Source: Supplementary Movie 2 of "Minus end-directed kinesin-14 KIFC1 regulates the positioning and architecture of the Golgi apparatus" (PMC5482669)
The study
KIFC1 is a minus end-directed kinesin-14 motor with an N-terminal tail, a coiled-coil stalk and a C-terminal motor domain. The authors express EGFP-tagged full-length KIFC1 or pieces of it in cultured human HEK293T cells and ask what each part does in the cell and to the Golgi.

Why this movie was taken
It is one of a set of live recordings, one per construct, made 24 h after transfection. Here the construct is probably KIFC1 ΔC-EGFP (amino acids 1-310, tail and stalk without the motor domain). Green is the EGFP fusion protein; there is no other marker. Single panel, confocal microscope, 63× objective, 1 s per frame for about 60 s; played at 15 frames/s. No scale bar or clock.

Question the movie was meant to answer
Where in the cells is the fusion protein, and does it move over one minute?

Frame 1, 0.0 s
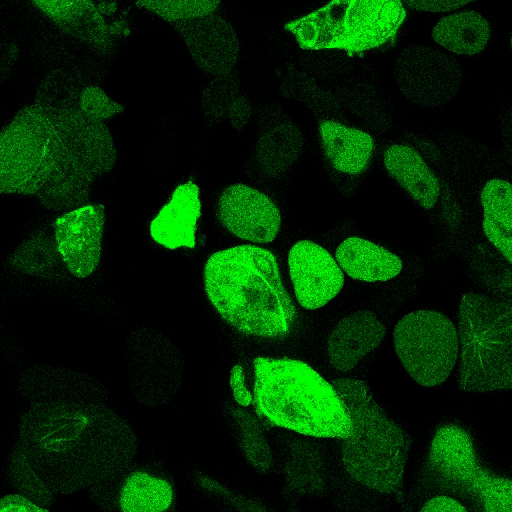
KIFC1 normally cross-links microtubules: its C-terminal motor steps toward minus ends, while its N-terminal tail holds a second microtubule without needing ATP [PMC6037785]. The tail also carries a nuclear localisation signal that importins bind; in mitosis they release the protein to the spindle [PMC6765185]. By its place in the file series this is the ΔC construct, with tail and stalk but no stepping motor, so the experiment asks where that fragment goes and whether anything still moves it.

At the start, most expressing HEK293T cells hold the fusion protein in the nucleus, seen as smooth, sharply bounded ovals with darker spots that are probably nucleoli and very little cytoplasmic signal. A minority show it on filaments: an aster radiating from one focus, converging fibres in a large dim cell, and a thick curved bundle in a brighter one. These are most likely microtubules, though no tubulin marker confirms it. One small cell holds bright clusters. Purified KIFC1 without its motor neither bundles microtubules nor gathers them into asters [PMC6037785], so the fragment has probably coated arrays the cell had already built. Expression varies widely, as expected after transient transfection. One frame cannot show movement, and filament binding alone would not require a motor.

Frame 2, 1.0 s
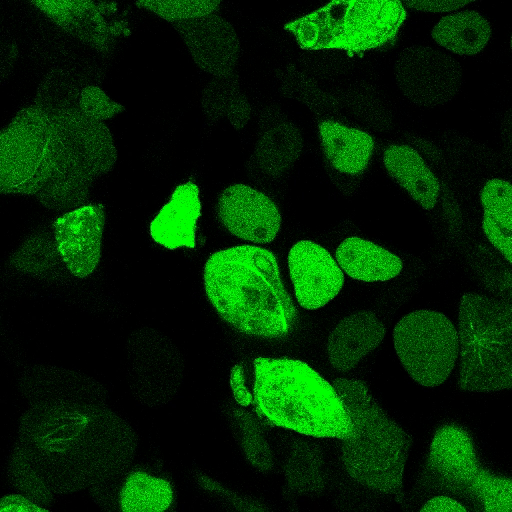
The fusion protein keeps its distribution over this second: nuclei that held it still hold it, their cytoplasm stays dim, and the aster still radiates from the same focus. The dark spots in the nuclei stay in place, as nucleoli would. This stability is expected, because exchange between nucleus and cytoplasm normally takes minutes. Molecules may be diffusing quickly inside each nucleus, but a uniform pool would hide it.

The thick bundle keeps its curve and the converging fibres in the large dim cell keep their layout; the grain over the dim cells differs between the frames, as expected when few photons are collected, so it says nothing about filament movement. Purified human KIFC1 that has clustered with tubulin steps along microtubules at about 0.15 µm/s [PMC6037785]. That would be about a hundredth of a nuclear length here, if nuclei are roughly 13 µm long, so one second cannot test for motor-driven transport.

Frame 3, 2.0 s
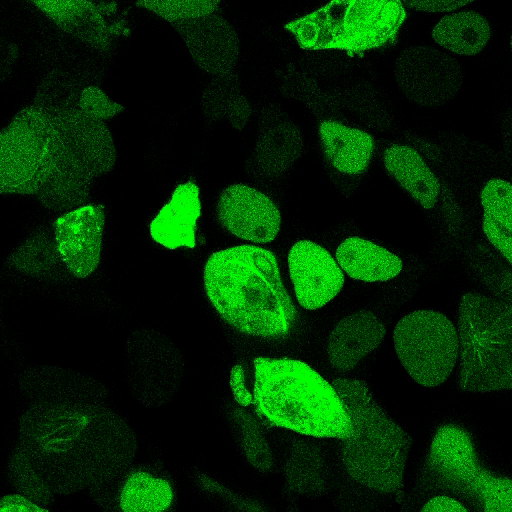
The fusion protein stays in the same compartments and on the same filaments for another second. The aster keeps its focus, the converging fibres keep their layout, and the thick bundle holds its curve and end points, with no cluster advancing along any of them. Individual molecules could still bind, slide and unbind without changing the pattern.

In the brightest cell, a curved band partly outlines a mottled oval, as it has since the first frame. The oval could be the nucleus, with protein concentrated in the cytoplasm around it or on perinuclear filaments. The small rounded body beside this cell, possibly a bleb or cell fragment, still contains a ring. Both structures are faint against grainy surroundings, so their changing clarity from frame to frame is not evidence of assembly or transport.

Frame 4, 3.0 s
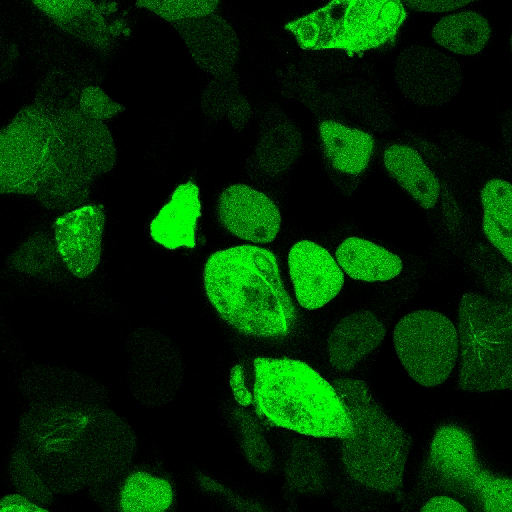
The fusion protein stays on its filaments with nothing built, lost or moved in this second. The aster's arms leave an unmoved focus, the converging fibres in the large dim cell keep their layout, and the thick bundle keeps its curve. The curved band around the brightest cell's mottled oval and the ring in the small body beside it are both still present.

The bundle's steady path past an oval, ringed structure fits a stiff array. Bundles like this need cross-links, but purified KIFC1 lacking its motor does not cross-link microtubules [PMC6037785]; the fragment may be coating a bundle held by other proteins, perhaps including the cell's own KIFC1. Whether the ring is a membrane-bounded compartment or a fold of the nucleus cannot be told without another marker. Nuclei keep their pools and nucleolus-like gaps, with no visible export.

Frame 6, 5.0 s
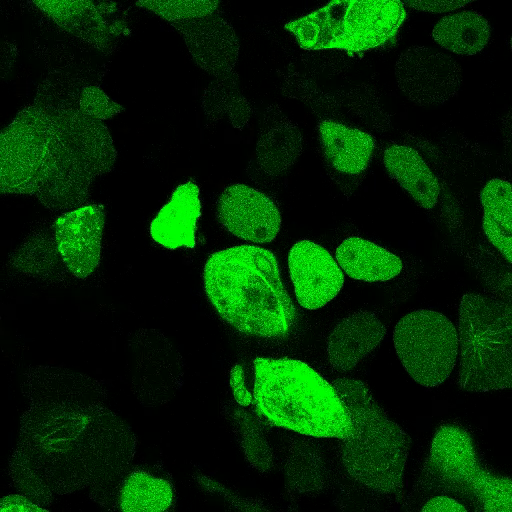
The fusion protein stays bound to the same filament arrays over these two seconds, with no visible transport or export from nuclei. The aster keeps its arms and focus. Nucleolus-like gaps stand out better only because the recorded grain is smoother; they have not grown, and nucleoli would not enlarge this fast.

In the large dim cell the fibres meet at one bright focus, as they have from the start. With diffuse protein around them and no distinct nuclear pool, they could be part of a mitotic spindle, but no chromosome marker confirms it.

A smaller cell carries bright clusters, many near its edge, that keep their spacing. They behave as stationary or very slow assemblies: perhaps overexpressed protein aggregates, cut-across filament bundles or membrane-associated pools. EGFP alone cannot identify them, and slow drift would need longer to detect.

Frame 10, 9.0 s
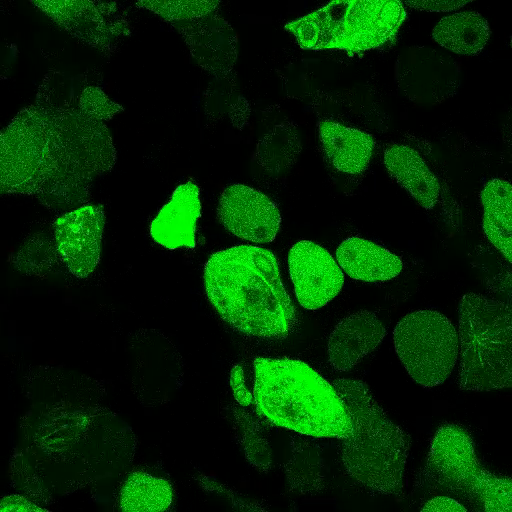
The fusion protein remains in the same pools over these four seconds. The aster's arms still meet at the same focus, and the thick bundle keeps its curve past the ringed structure. Nuclei show no visible loss of signal to their cytoplasm, and their nucleolus-like gaps stay put.

In the possible mitotic cell, the fibres keep their positions and bright focus. They look softer, but so does fine detail across the whole field, so this is a recording effect and not spindle disassembly. The brightest cell's curved band still partly surrounds the mottled oval, consistent with protein concentrated around a nucleus.

The bright clusters in the smaller cell keep their arrangement, and none makes a directed run. At 0.15 µm/s, clustered full-length KIFC1 would cover about 0.6 µm here, near one twentieth of a nuclear length, so fast transport looks unlikely, but slow stepping is still untested.

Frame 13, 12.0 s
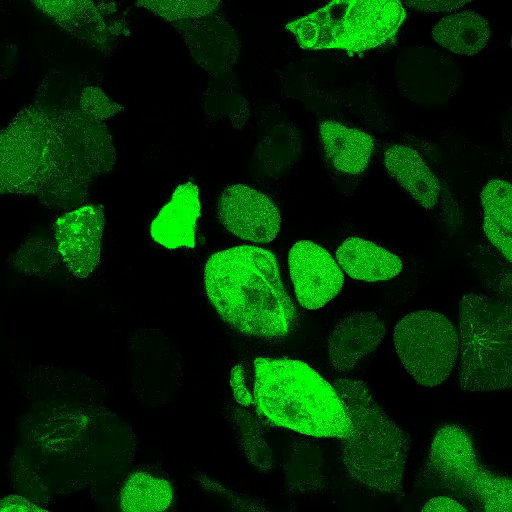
The fusion protein stays in the same pools for another three seconds, with no transport along filaments or export from nuclei. The possible spindle keeps the same strands and bright focus, and the aster and thick bundle also hold their positions, so the filament scaffold is steady.

That does not mean the molecules are fixed. Purified KIFC1 without its motor binds microtubules briefly and diffuses along them at about 0.09 µm²/s in low-salt buffer [PMC6037785], enough to wander roughly 0.4 µm in one second. Such movement in both directions would leave an evenly coated filament looking unchanged; only photobleaching or single-molecule imaging would show it.

The bright clusters in the smaller cell keep their places. One very bright cell excludes the protein from several rounded spaces, probably vacuoles, beside a ringed body; heavy overexpression or stress could produce these, but EGFP alone cannot say.

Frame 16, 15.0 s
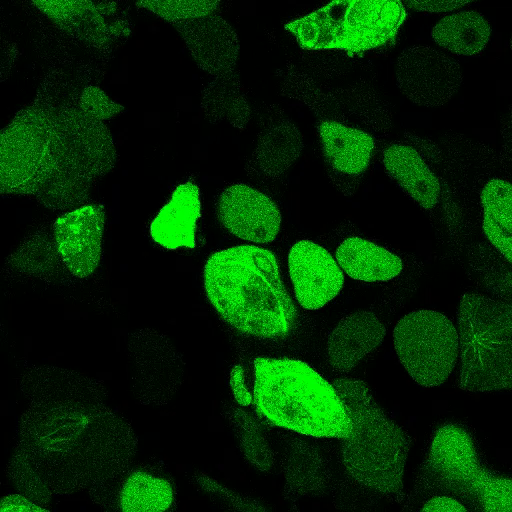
The fusion protein stays in the same places over these three seconds. In the large cell that looks bright on one side, a long fibre runs along the edge of an oval, probably the nucleus; it has been there since the start. In the dim neighbour of the brightest cell, faint fibres curve in a similar way. Interphase microtubules often bend around the nucleus like this, so some cells probably carry the protein on microtubules without being in mitosis.

Fine detail sharpens across the whole field at 15 s, but this is a periodic refresh of the recorded image and not new binding, growth or a change of focus. The thick bundle keeps its curve, the aster and the possible spindle keep their foci, and no cluster makes a directed run.

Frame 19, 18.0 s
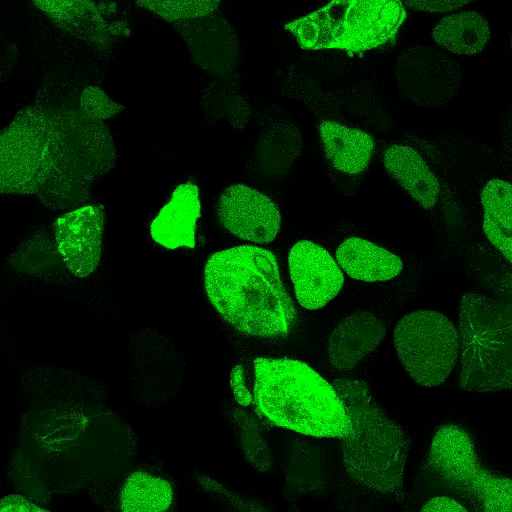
The fusion protein remains in its nuclear and filament-bound pools, with no visible export or directed run in these three seconds. In the small cell, the brightest clusters stay within about 2% of a nuclear length of their places. A team of full-length KIFC1 stepping steadily at 0.15 µm/s would have covered about 2.7 µm since the start, roughly a fifth of a nuclear length. The clusters' stable arrangement therefore argues against sustained transport at that speed, though slower or intermittent stepping remains possible.

The fibre around the probable nucleus of the large cell keeps its course, and the aster and possible spindle keep their foci, so nothing points to depolymerisation.

The oval beside the thick bundle has a thin dark outline with protein on both sides. That suggests a membrane boundary, perhaps a nuclear fold or small compartment, rather than a filament ring.

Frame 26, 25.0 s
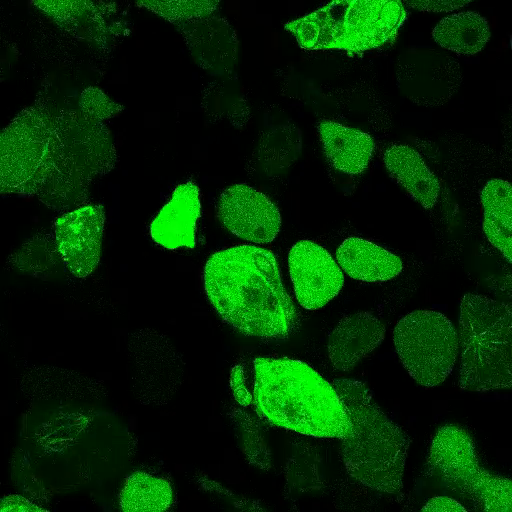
The fusion protein stays on a stable filament scaffold, with no visible export from nuclei. In the possible mitotic cell, the strands leave the bright focus, spread, and draw together again toward the opposite end, where the second focus is much less distinct. This spindle-like outline supports a mitotic reading only modestly. The aster's focus stays fixed.

In the thick-bundle cell, the dark central region contains rounded gaps, perhaps nucleoli or vacuoles, and the bundle runs continuously from beside the ringed oval to its bright lower end.

The bright clusters keep their arrangement. Steady stepping at 0.15 µm/s would by now have carried them about 3.8 µm, more than a quarter of a nuclear length, so sustained motor-driven transport at that speed looks increasingly unlikely. Lacking a motor domain would explain this, but so would immobile aggregates.

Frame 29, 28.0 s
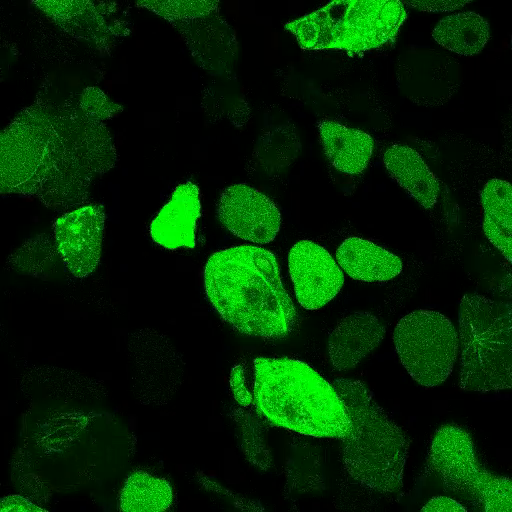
The fusion protein stays bound to the same filaments. The thick bundle is a continuous line from beside the ringed oval to its bright lower end, on the path it has held from the start. Its middle stretch has dimmed slightly relative to its surroundings, by roughly a tenth, while the nuclei have not dimmed, so general bleaching is not the reason; a slight tilt out of the optical section or some loss of bound protein could be. The bundle lies between a broad mottled region and a thinner, dimmer strip at the cell's edge. It may therefore be microtubules pressed along the nucleus, though without a nuclear marker this is a guess.

The curved band in the brightest cell and the ring in the small body beside it persist. The aster and possible spindle keep their foci, the nuclei keep their pools, and the clusters make no directed run. The spindle-like array shows no clear elongation, though three seconds is too short to judge mitotic progress.

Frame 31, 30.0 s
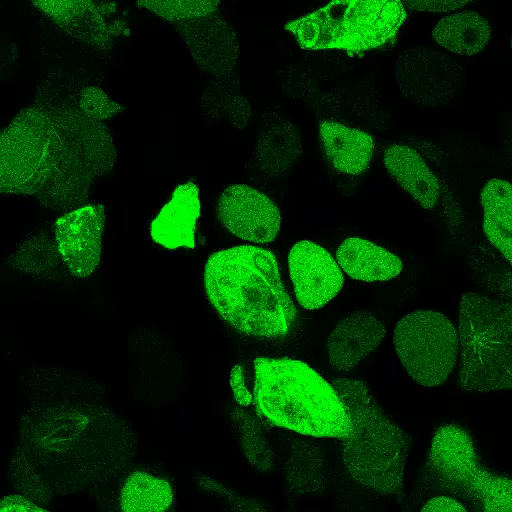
The fusion protein stays on the same scaffold, with no directed run and no visible nuclear export. In the possible mitotic cell, the curved strands form a slim lens, joined at the bright focus and tapering less clearly at the other end. That outline is about three quarters of a nuclear length, a plausible size for a spindle, and the cell still has no separate nuclear pool. This fits protein released from the nucleus at envelope breakdown and bound to spindle microtubules, though microtubules curving around an unlabelled body would look similar. The array has not lengthened, which gives no sign of anaphase.

Detail sharpens across the field at 30 s with the recording's periodic refresh, so the crisper lens and aster do not show fibres gathering. The thick bundle keeps its path, and the bright clusters keep their arrangement.

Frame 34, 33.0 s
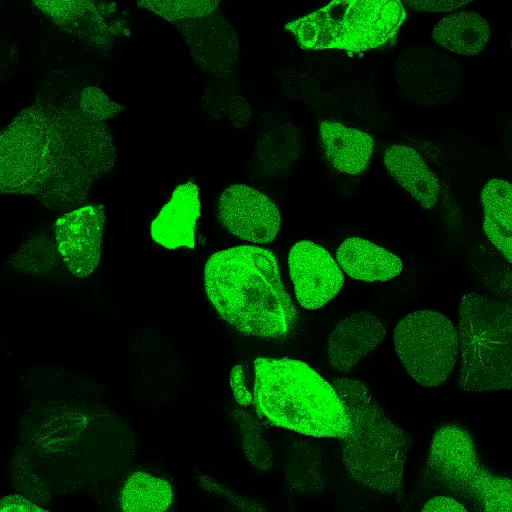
The fusion protein stays on its existing scaffold over these three seconds, with no directed run and no visible nuclear export. In the brightest cell's dim neighbour, short fibres near the edge keep their places against diffuse protein. They are probably stretches of microtubule crossing the focal plane, and their persistence fits bound protein better than travelling particles. Microtubules in many cultured cells grow at roughly 0.1-0.3 µm/s, so a growing tip would add less than 1 µm here, too little to judge in such faint fibres.

In the possible mitotic cell, separate strands still spread from the bright focus and approach one another at the far end, in the same places as before. Because the second focus stays indistinct, a spindle remains possible, but so does an interphase array from one organising centre. The aster, thick bundle and bright clusters hold their arrangement.

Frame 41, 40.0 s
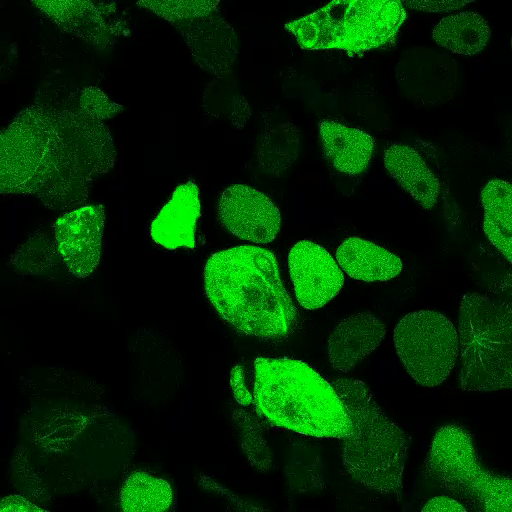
The fusion protein stays on the same arrays for another seven seconds, and the filaments carrying it keep their shape. In the possible mitotic cell, the outer strands remain the same distance apart to within about 2%, so they are not visibly bending or gathering. A metaphase spindle can hold a steady length for many minutes while its microtubules turn over, but an interphase array could be just as still, so the fan does not settle which this is.

In the large one-sided cell, the fibre beside the probable nucleus keeps its course. The aster's focus and thick bundle stay put, and the nuclei keep their pools. The small cell's clusters make no directed run, so if any protein is being carried, it is not in resolvable packets moving steadily at kinesin-14 speed.

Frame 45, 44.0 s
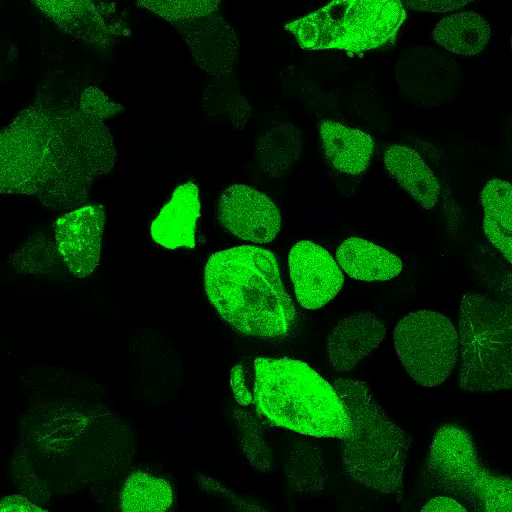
The fusion protein stays on the same arrays for another four seconds. In the possible mitotic cell, the strands keep their spacing and still spread from the unmoved bright focus.

In the brightest cell's dim neighbour, short fibres near the upper edge and a bright stretch near the lower edge keep their places, joined by a faint curve below an oval area, possibly its nucleus. These are probably microtubules crossing the plane at different points; growth cannot be separated from noise in such faint fibres.

The aster, thick bundle and nuclear pools persist. The small cell's clusters keep their arrangement, although steady stepping at 0.15 µm/s would by now have covered about 6.6 µm, half a nuclear length. This fits a motorless fragment, but stationary aggregates of full-length motor would look the same.

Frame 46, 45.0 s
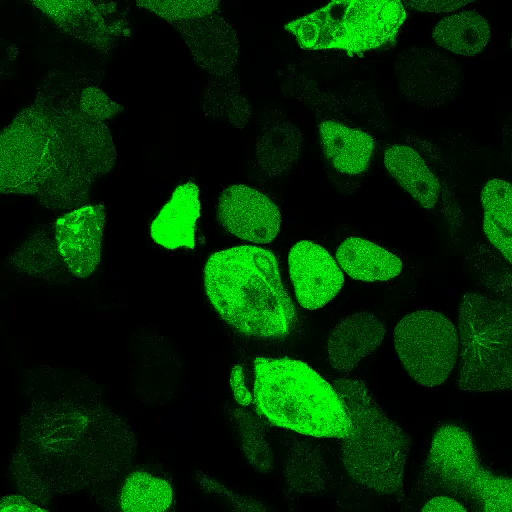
The fusion protein stays on the same scaffold over this second, with no directed run and no visible nuclear export. Detail sharpens with the recording's periodic refresh, which makes existing structures easier to read without changing them.

In the large one-sided cell, fine fibres beside the probable nucleus splay from near a short bright stretch. This resembles interphase microtubules fanning from an organising centre near the nucleus, though no centrosome marker confirms it.

In the possible mitotic cell, the strands and bright focus keep their places. In the small cell, some clusters look elongated or curved, within the same arrangement. A few may be pieces of filament bundle or clusters along a membrane, but their shapes are too close to the resolution limit to tell. The aster and thick bundle hold their positions.

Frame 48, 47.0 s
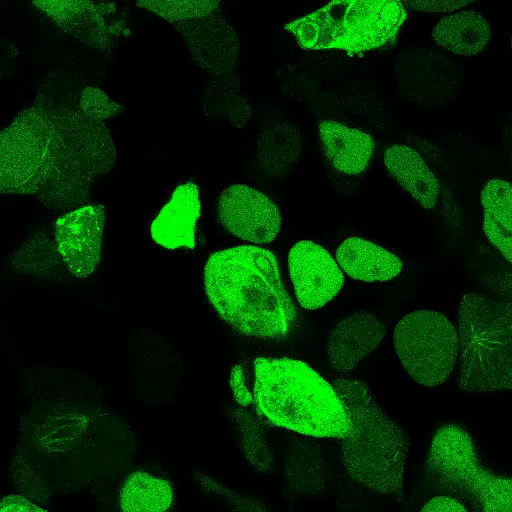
The fusion protein stays on the same arrays for two more seconds, with no directed run and no visible nuclear export. In the small cell, the clusters keep both their positions and their shapes, including a curved group along one edge, so they neither merge nor separate. Aggregates or protein held at a membrane would behave this way.

In the possible mitotic cell, the strands still leave the bright focus and draw together toward the far end. This lens has kept its outline, so nothing yet indicates progress through mitosis. The splayed fibres beside the probable nucleus of the large one-sided cell are too faint to follow, leaving the organising-centre reading unconfirmed. The aster and thick bundle keep their positions, as a stable microtubule scaffold would.

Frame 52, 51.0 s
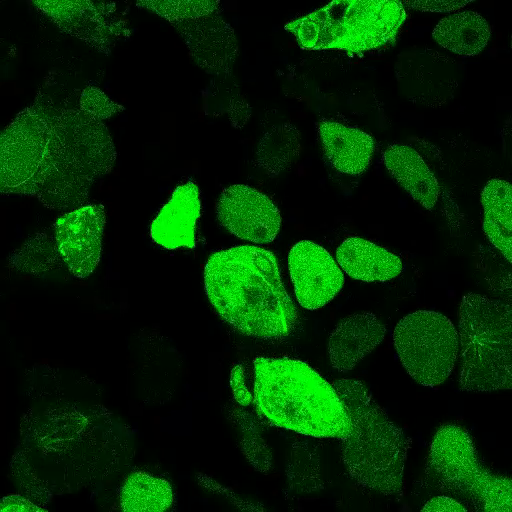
The fusion protein stays on the same scaffold for another four seconds, with no directed run and no visible nuclear export. In the large one-sided cell, the protein-carrying fibre still traces the edge of the probable nucleus, through the short bright stretch. Its unchanging course fits microtubules wrapped around an interphase nucleus better than new growth.

In the brightest cell's dim neighbour, the short bright stretch near the lower edge keeps its place throughout. A carried particle stepping steadily at 0.15 µm/s would move about 0.6 µm here, some 5% of a nuclear length and more than this stretch shifts, so it is probably a fixed filament segment.

The possible spindle's strands still meet at the same focus without lengthening, so its mitotic state remains unresolved. The aster, thick bundle and clusters hold their arrangement.

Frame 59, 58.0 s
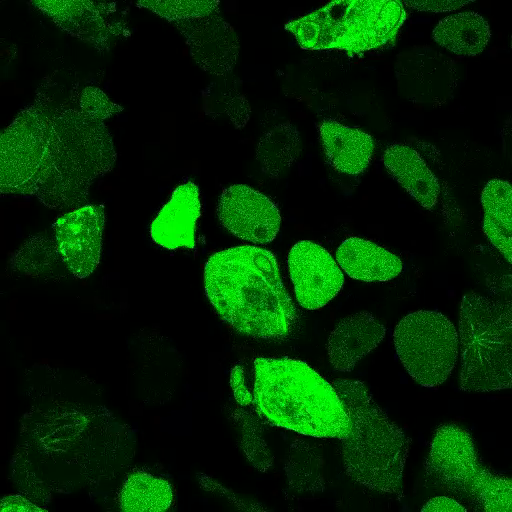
The fusion protein ends almost a full minute in the same places it started: nuclear pools in most cells, filaments in a few, and stationary clusters in one. A team of full-length KIFC1 stepping steadily at 0.15 µm/s could have covered about 8.7 µm by now, more than half a nuclear length, yet the bright clusters have shifted by less than 2% of one. ATP-independent binding through the tail would explain attachment without transport, but full-length motor held in bundles could look the same.

At 58 s the aster's arms still surround the same focus. Two paler ovals lie in the same cell, one on each side of the aster. If they are nuclei without the protein, this is an interphase or newly divided cell with microtubules around a centrosome and not a monopolar spindle. The possible spindle keeps its outline without lengthening; a minute is too short to exclude a slow or arrested mitosis. Nuclei show no visible export, so import and retention still appear to hold the protein there.

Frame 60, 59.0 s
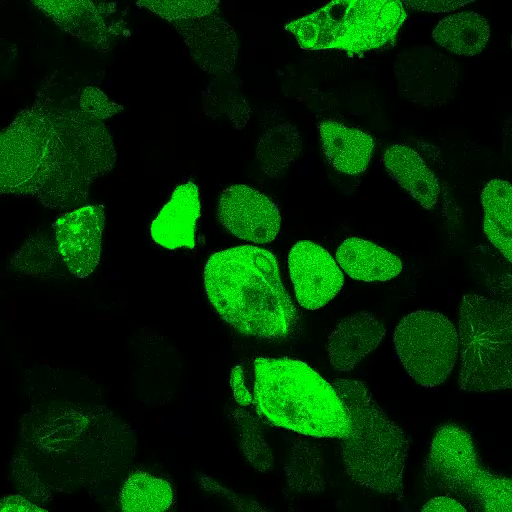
The fusion protein keeps its places over this last second: nuclei hold their pools around the same nucleolus-like gaps, and the aster and the possible spindle keep their foci.

Over the minute, the protein is mainly nuclear in most cells and on stable filaments or clusters in a minority, with no resolvable directed transport. The clearest change is slow: the middle of the thick bundle loses roughly a third of its contrast and one strand of the possible spindle about a quarter. Nuclear signal is steady, so overall bleaching is not the cause; a slight tilt out of the optical section or a net loss of bound protein could be.

Nuclear import and tail-mediated microtubule binding, both known from other work on KIFC1 [PMC6534603, PMC6037785], could explain the distribution without a working motor. A steady pattern does not mean fixed molecules: they could bind, release or diffuse along evenly coated filaments unseen. Photobleaching recovery and a motor-dead full-length control would help separate these possibilities.

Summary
KIFC1's tail carries a nuclear localisation signal and an ATP-independent microtubule-binding site, so import into the nucleus and binding to microtubules compete for the protein. At 0 s most expressing cells hold the fusion protein in the nucleus, outside probable nucleoli. A minority carry it on filaments, probably microtubules: an aster, a lens-like fan, fibres around a probable nucleus and a thick bundle. One small cell holds it in clusters.

This layout persists to 59 s. The fan's strands keep their spacing to within about 2%, the fibre around the nucleus keeps its course, and the brightest clusters shift by less than 2% of a nuclear length. Nuclei show no visible export. Apparent sharpening at 15, 30 and 45 s is a periodic refresh of the recording, seen in sister movies too. The clearest gradual change is a loss of contrast in the thick bundle's middle (about a third) and in one fan strand (about a quarter), from slight tilt out of the optical section or loss of bound protein. Purified KIFC1 without its motor diffuses along microtubules [PMC6037785], so single molecules may move unseen.

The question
The movie answers the question partly. It shows location clearly at 0 s and again at 59 s: mainly nuclear in most expressing cells, and on filaments, in clusters or spread through the cytoplasm in others. The filaments and nuclei are identified by shape alone.

For movement, no resolvable cluster makes a directed run. Clustered full-length KIFC1 moves at about 0.15 µm/s in purified form [PMC6037785], which would be more than half a nuclear length in this minute; sustained transport of visible packets at that speed is unlikely. Slower, intermittent or single-molecule movement is not excluded. The place of the file in the series makes it Movie 2, the ΔC construct; the pattern alone would not, because full-length protein in Movie 1 is also nuclear in most cells and on asters in dim ones. There is no Golgi marker.

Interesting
1. The aster and fan lie in dim cells without a distinct nuclear pool, while many brighter cells keep the protein nuclear. Overloaded import therefore cannot be the whole explanation; cell-cycle stage may matter. The fan could be a spindle. The aster's cell contains two paler ovals; if these are nuclei, it is not mitotic. Because purified KIFC1 without its motor does not build asters or bundles [PMC6037785], the fragment probably coats arrays the cell made itself. I am confident of the pattern, but not of the cause. DNA, tubulin and phospho-histone H3 labels, with import-signal mutants, would test it.

2. Across the sister movies, removing the tail (ΔN) leaves most nuclei nearly empty, and the tail alone is mostly nuclear, with no comparable aster in that field. Asters appear with full-length protein and with tail plus stalk. The tail may thus direct import, while pairing through the stalk strengthens filament binding; this is a guess from one field each. Matched expression and a stalk mutant that cannot pair would test it.

3. Two bright cells contain ringed ovals, and one also has rounded spaces that exclude the protein, all persisting to 59 s; one small cell keeps bright clusters for the whole minute. The ovals could be nuclear folds, micronuclei or stress vacuoles, and the clusters aggregates, condensates or membrane-associated protein. Clusters also occur with the motor domain alone, so overexpression is a likely part of the cause. Lamin, membrane and lysosome markers, EGFP alone and photobleaching recovery would distinguish them.

